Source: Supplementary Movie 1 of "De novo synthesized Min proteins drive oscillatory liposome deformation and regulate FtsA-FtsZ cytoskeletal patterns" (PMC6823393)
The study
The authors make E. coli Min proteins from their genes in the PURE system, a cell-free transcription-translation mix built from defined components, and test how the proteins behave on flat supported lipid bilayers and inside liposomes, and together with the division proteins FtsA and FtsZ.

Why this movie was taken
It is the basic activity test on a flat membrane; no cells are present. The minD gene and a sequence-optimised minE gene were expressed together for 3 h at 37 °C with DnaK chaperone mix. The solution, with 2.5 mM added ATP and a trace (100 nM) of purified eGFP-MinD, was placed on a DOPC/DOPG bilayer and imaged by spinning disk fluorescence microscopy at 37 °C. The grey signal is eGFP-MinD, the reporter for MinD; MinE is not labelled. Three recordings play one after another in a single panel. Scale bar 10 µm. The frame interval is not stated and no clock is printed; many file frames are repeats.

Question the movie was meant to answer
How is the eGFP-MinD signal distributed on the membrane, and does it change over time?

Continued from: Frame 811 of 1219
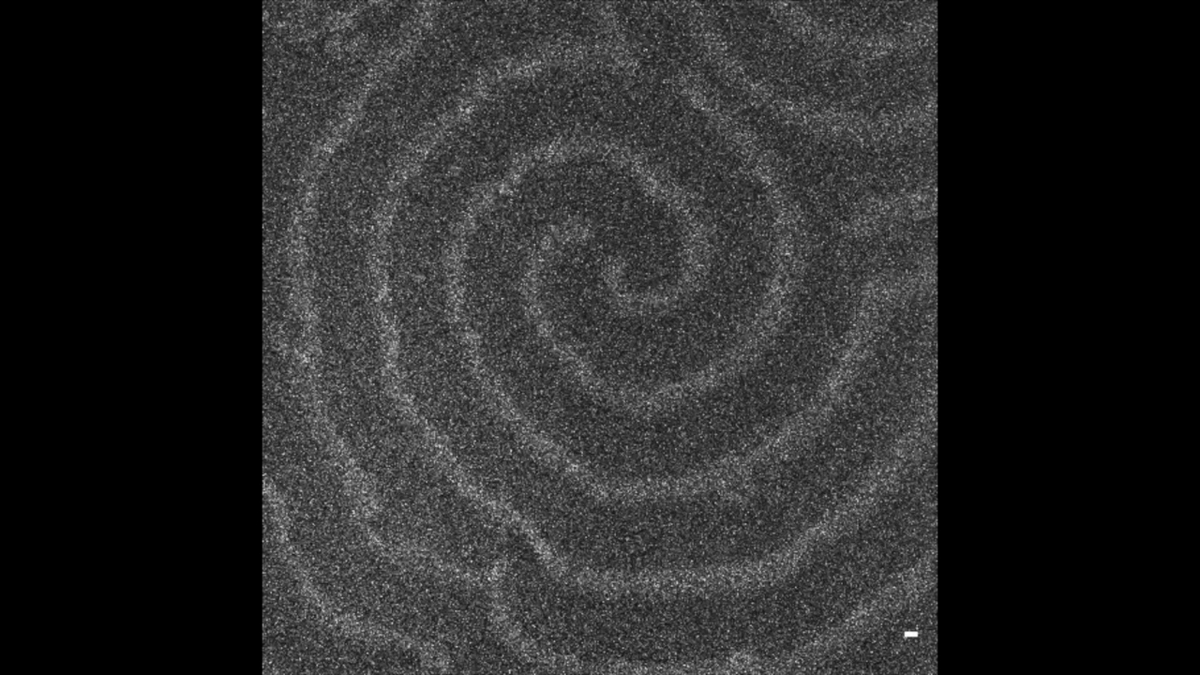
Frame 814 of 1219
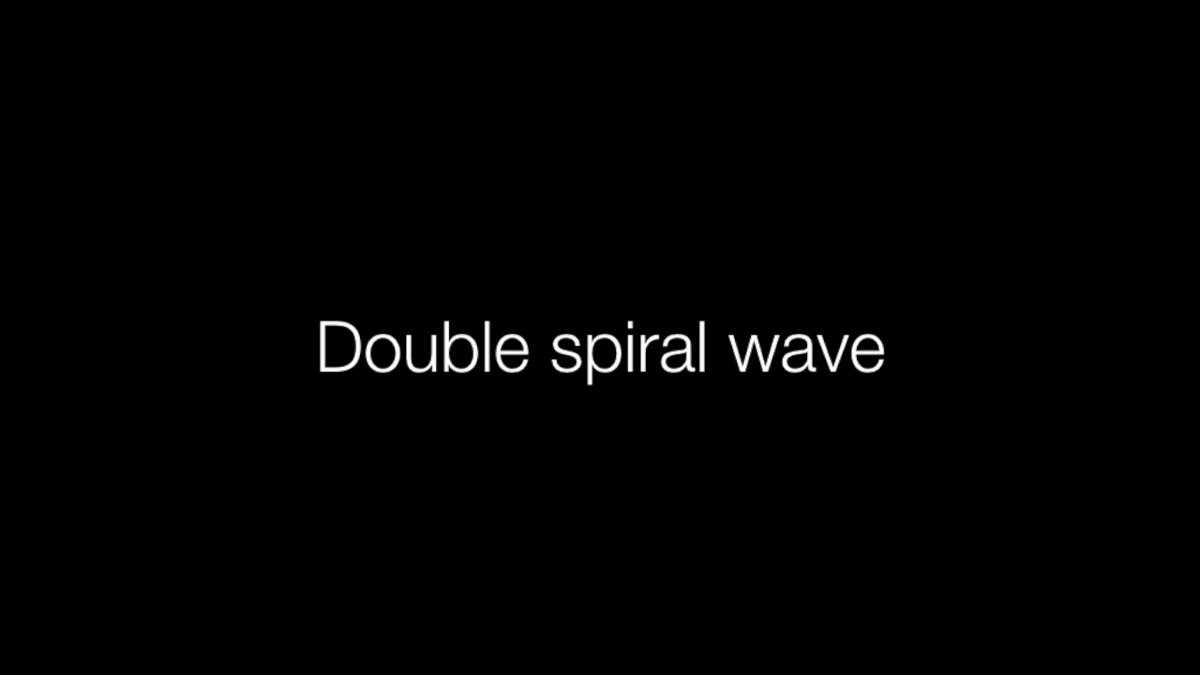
No MinD dynamics can be read here. The second recording ends with the MinDE spiral still sending out arms at full contrast, and a title card announces a "Double spiral wave". As before, the loss of eGFP-MinD signal is an edit, not detachment, and the roughly 45 file-frame cycle should not be carried across it.

The label could mean two things. In excitable and oscillatory media generally, a broken wave has two free ends, which curl into a mirror-image pair turning in opposite senses. Their MinD fronts would then meet and fuse between the cores into shared outward waves. Alternatively, two arms could turn the same way around one centre, but the last recording already showed two such arms under the plain "Spiral wave" title. The counter-rotating pair is therefore my guess; the handedness of the two MinD tips will decide it.

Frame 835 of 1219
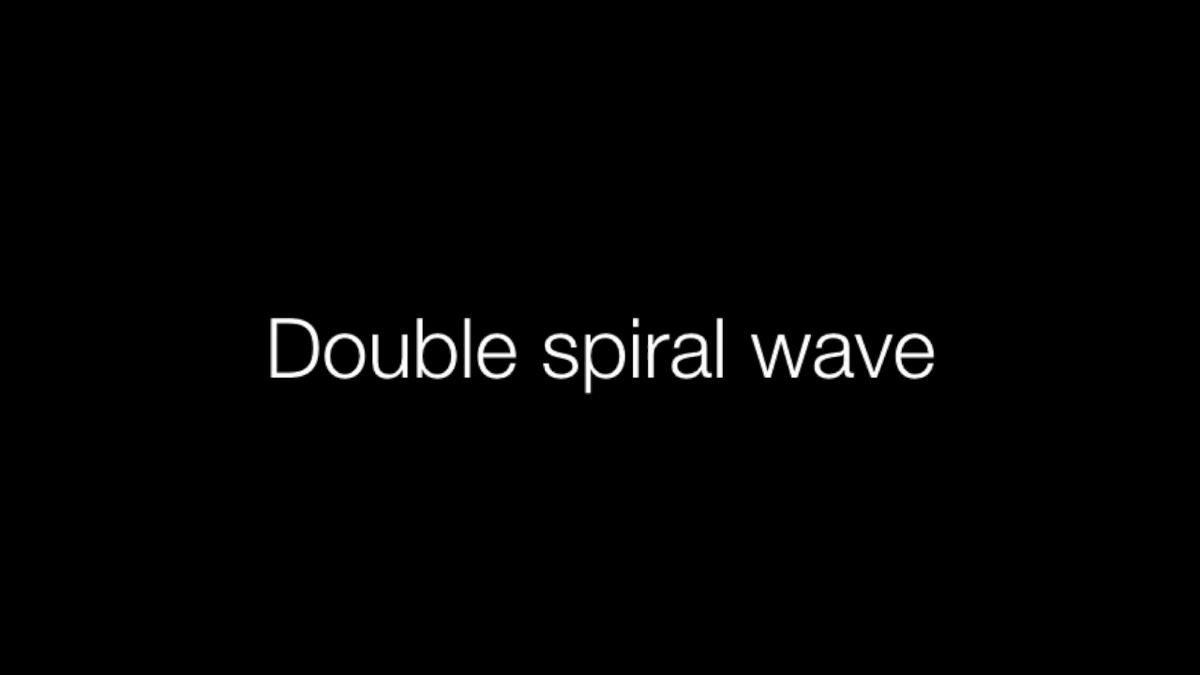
The MinDE system stays out of view: the "Double spiral wave" title fills this whole interval, so it adds nothing about MinD attachment or MinE-driven release. These file frames are not reaction time, and they neither support nor weaken my guess of a counter-rotating pair. That still rests on whether the two eGFP-MinD tips in the third recording curl in opposite senses or the same one.

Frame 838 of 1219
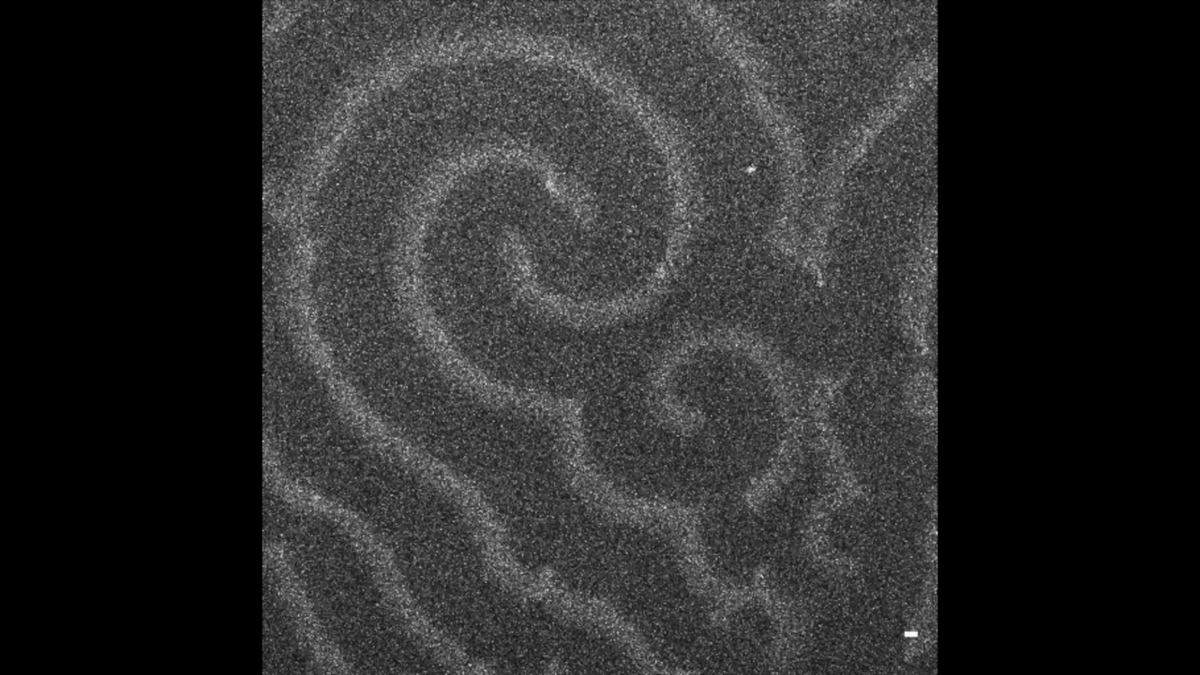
The MinDE system returns in a new recording with two centres of opposite handedness, about 190 µm apart, so my guess of a counter-rotating pair is partly supported. At the larger centre, two eGFP-MinD arms both wind outward counterclockwise, their inner ends roughly 60 µm apart. The smaller centre, below and to the right, has one short hooked band winding clockwise. It is therefore no simple mirror pair, and the authors' label could refer to the two large arms or to the two centres.

If both centres send waves outward, as the last spiral did, the large one should turn clockwise and the small one counterclockwise. Arms around the large centre lie about 80 µm apart, between the spacings of the earlier recordings. Kinks and breaks surround the small centre, and two bands converge in a V to its upper right. These are probably places where domains reload MinD out of phase and colliding waves extinguish each other. Rotation still needs later frames.

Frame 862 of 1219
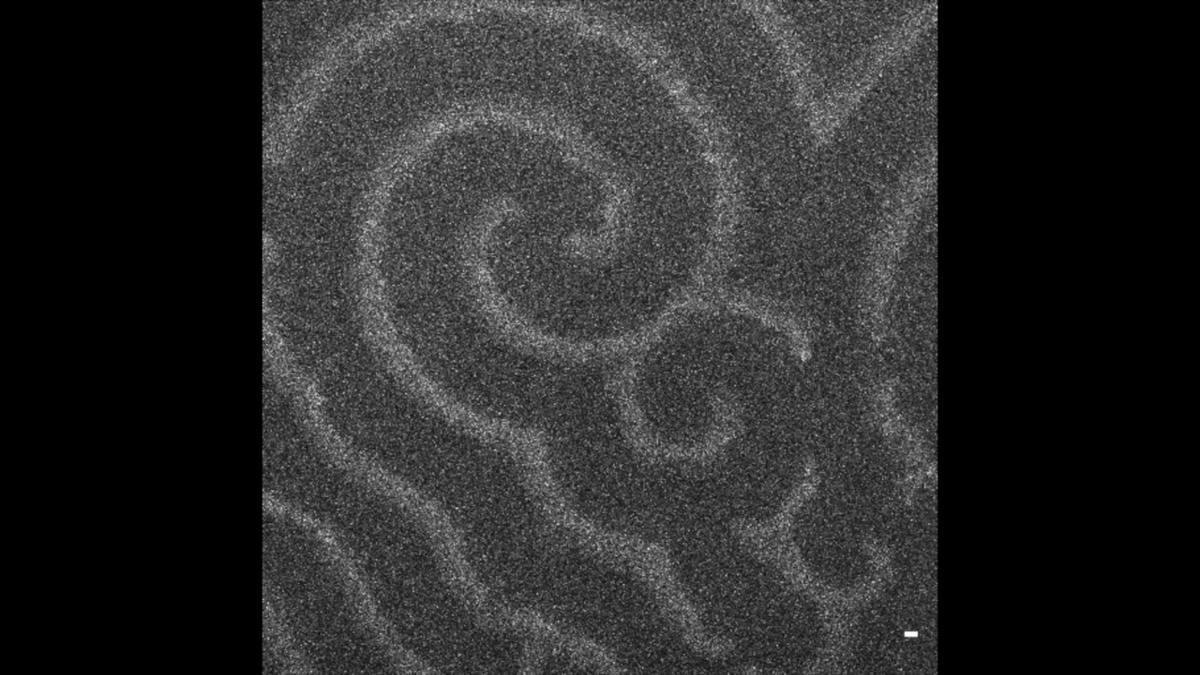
The MinDE system is running two counter-rotating wave sources, confirming my prediction. The large core's two MinD arm ends turn clockwise and the small core's tip counterclockwise, as the large arms expand outward about 30 µm. That is a little over a third of a spacing, implying one wave per about 61 to 64 file frames and a full turn of the two-armed core in about twice that.

Where the sources meet, fronts collide. Between the cores the bands touch and fuse into one segment, still loaded with MinD. On the small core's far side, its arm merges with a wave from a neighbouring domain and the overlap then goes dark, leaving two separated ends. The V beyond the cores closes like a zip: its tip retreats about 100 µm, faster than either front. This supports mutual extinction, probably because each front runs into membrane just swept by MinE and not ready to reload.

The kink in the lower arm moves outward with it, along the line where the two sources' fronts meet. It is therefore probably the seam between a front from the large core and one from the small core, rather than a pinned bilayer flaw.

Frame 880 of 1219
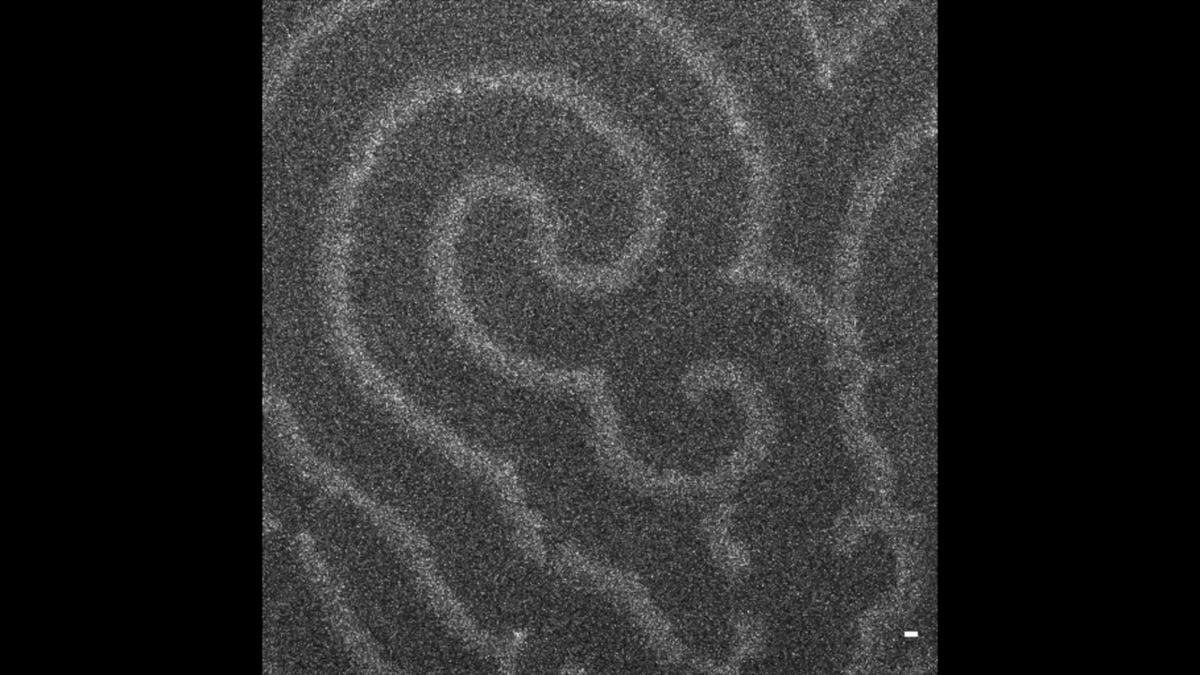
The MinDE waves are reconnecting, at the large core and between the two sources. Both cores keep their opposite rotation, but the large core's two MinD arm ends curl toward each other and join into one smooth S-shaped band. In the second recording the ends exchanged a tip without forming so complete a bridge. The membrane between them has probably recovered enough to load MinD; if rotation continues, MinE-driven release should split the S again.

Between the sources, the fused segment clears and its remaining ends become two shared fronts moving apart: the large outer arm is joined to the small core's older arm, the inner arm to its newer one. The older arm then meets the wave from the far side. Beyond the small core, the branched MinD patch breaks into fragments, probably where converging fronts extinguish each other.

Large-core fronts advance about 27 to 30 µm over four recorded steps, each worth five file frames, which fits the same pace of one wave per about 61 to 62 file frames.

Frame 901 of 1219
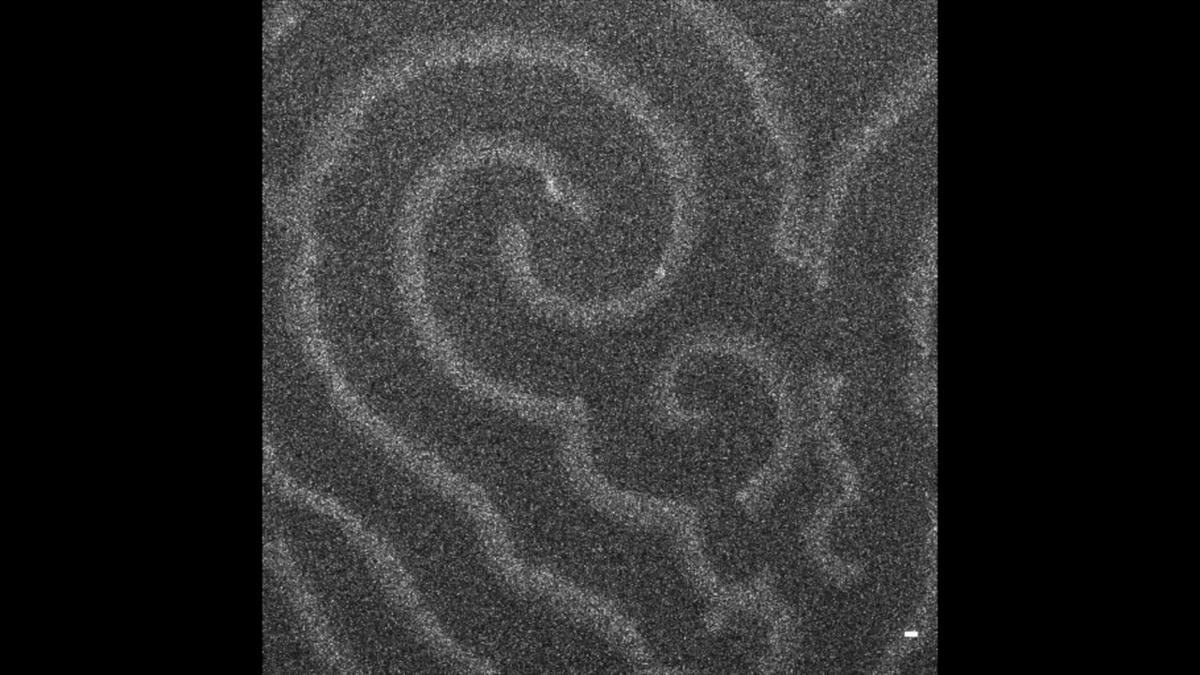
The large MinDE core splits its S-shaped band again, as predicted, and the two arms exchange tips in doing so. The bridge kinks, and then a gap opens near the end of the lower arm, so the middle piece stays with the upper arm as its new tip. The ends are left about 60 µm apart, and the lower one is freshly cut. Joining is thus a passing phase of each half turn, probably because MinE strips one side of the bridge while fresh membrane just beyond each tip keeps loading MinD.

The small core still turns counterclockwise, its tip curling under. Its arm first touches the MinD fragment on its lower side, then is cut near that junction. The large core's inner front is now joined to that fragment instead, leaving the small hook with two free ends. Beyond it, the older arm and the far-side wave touch, then clear along part of their contact, again fitting mutual extinction.

Large-core fronts advance about 22 to 28 µm over four recorded steps, consistent with one wave per about 61 file frames. Band contrast holds.

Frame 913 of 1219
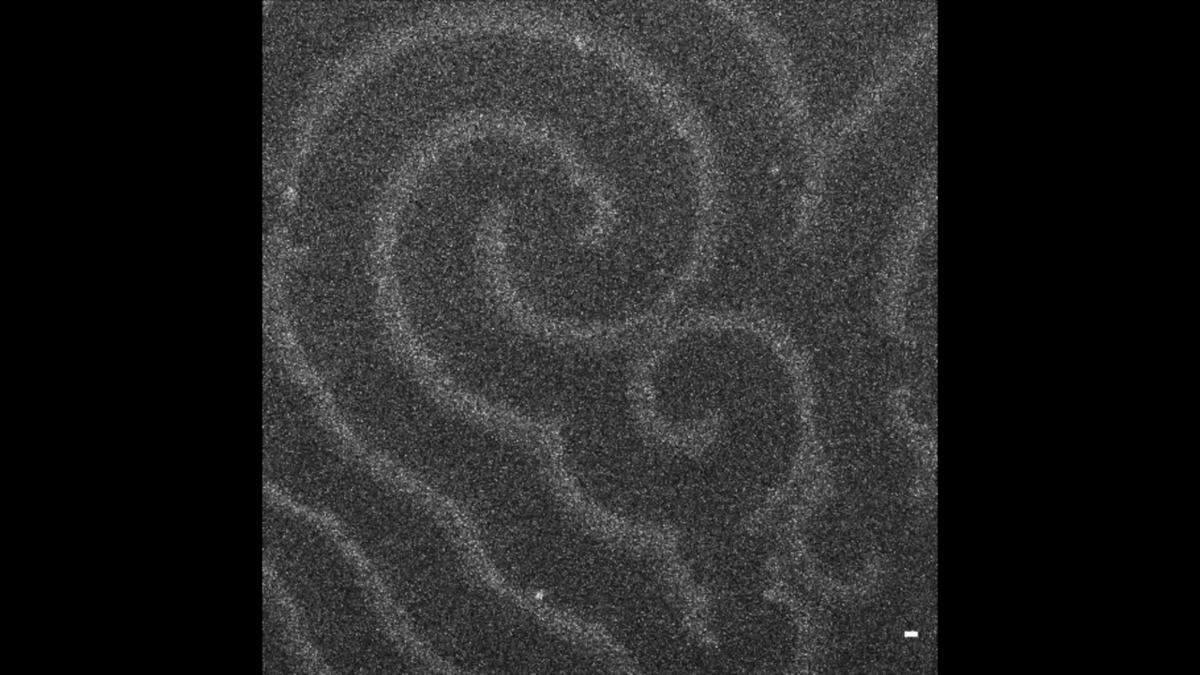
The MinDE sources are repeating their collision, now with the next pair of waves. The MinD arms from the two counter-rotating cores converge and fuse between the centres, as at frame 862, so paired collisions recur once per wave. Large-core fronts advance about 20 µm over three recorded steps, again one wave per about 61 file frames. Both cores keep turning, and the large core's upper arm hooks inward as MinD loads ahead of its tip.

Beyond the cores, the V zips further into a Y: its two fronts merge, leaving a short MinD stem whose end then clears, again fitting mutual extinction. The small core's outer arm fuses with the far-side wave. The large core's inner front loses its brief link to the lower fragment, probably because MinE strips MinD there faster than membrane ahead can reload. Fresh fronts approach from the right-hand domain, so that source is still cycling too.

The whole field dims by about 12% in the last step, bands and background together, so this is an imaging change and not MinD leaving the membrane.

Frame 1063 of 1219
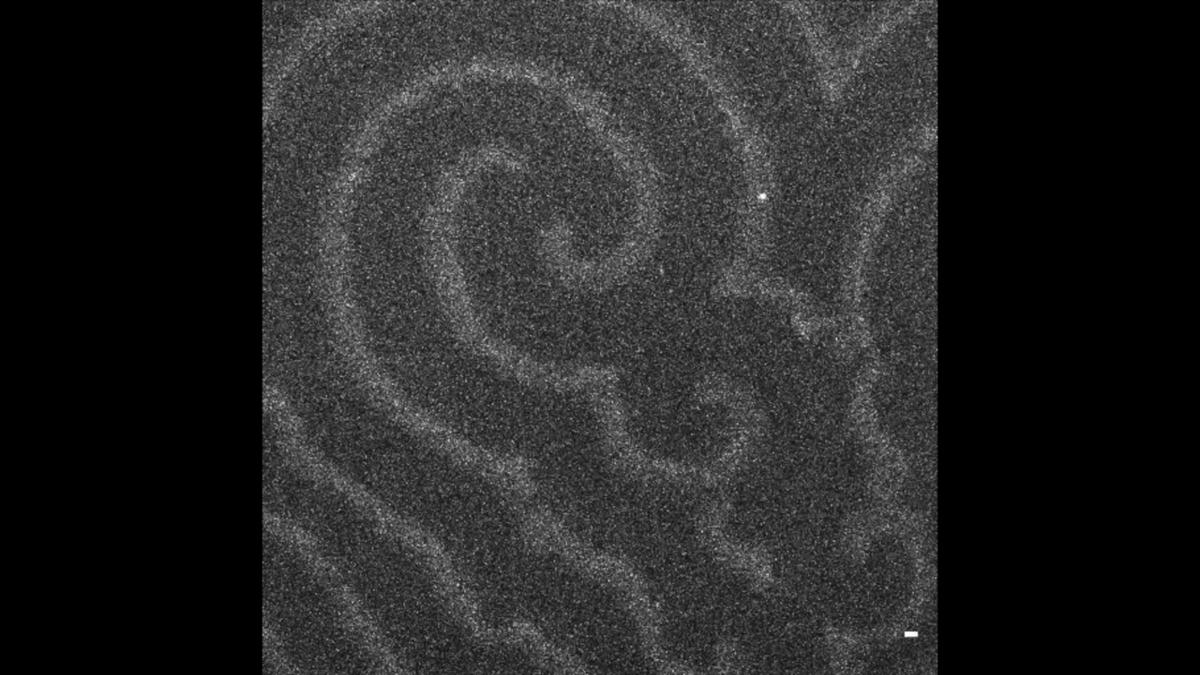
The counter-rotating MinDE sources keep nearly the same rhythm: about 61 file frames per wave around the large core and 63 around the small one, so a full turn of the two-armed core takes about 123. At frame 1038 most fronts lie close to where they did at 913. Spacing and band contrast hold, giving no sign of failing ATP or MinE.

The same events recur with each wave. The large core's arm ends meet and part, exchanging tips as before, the two sources' fronts fuse between the cores, and the V zips down and reopens. Probably each membrane site reloads MinD a fixed time after MinE clears it.

The large core itself is slowly changing. Its two tip sites move apart, from about 40 to 50 µm: the right one stays put while the other drifts away from the small source. Their tie is probably loosening.

The boundary below the small core is less regular: an isolated MinD fragment at 938 has become a longer branch almost touching the hook at 1063. To its right, another hooked end turns counterclockwise once per wave, probably a third, smaller centre.

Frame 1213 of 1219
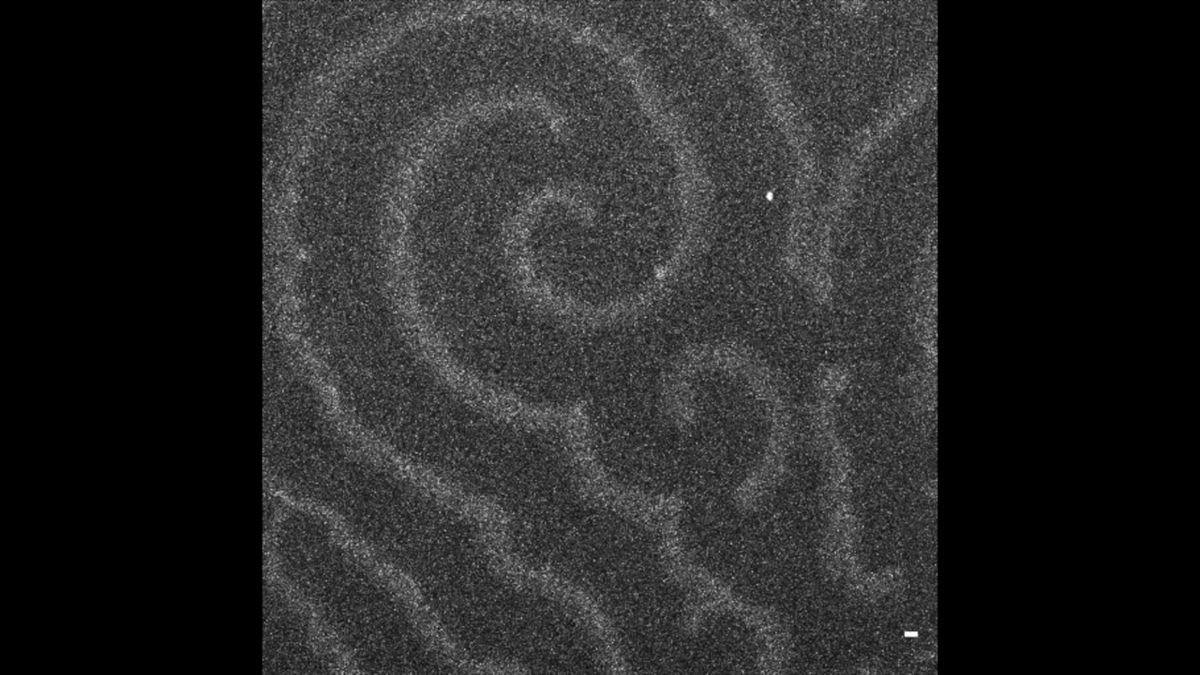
The MinDE sources hold their rhythm for another full turn. After 125 file frames most large-scale fronts are back almost where they were, and band contrast gives no sign of failing ATP or MinE.

The large core, however, keeps coming apart. Its right tip site stays fixed while the other drifts on, widening their separation from about 50 to 62 µm. The arms still join twice, near 1084 to 1093 and 1159 to 1168, and each time the upper arm keeps the inner hook's tip while the other arm is cut back. But the bridge forms farther from the fixed tip and later in the cycle; now, at the phase where they joined a turn ago, the ends lie about 70 µm apart. Waves heading the way the tip drifts pass slightly faster, once per 57 to 58 file frames, as expected ahead of a moving source.

An outward-moving crest breaks at its lower-left kink, then is whole again, probably as MinD reloads the gap from both sides. The lower-right hook turns counterclockwise once per wave in both cycles, supporting a third, smaller centre, though its arm stays short between colliding fronts. At the far lower-left edge, two successive crests now join, perhaps through a disturbance from outside the field.

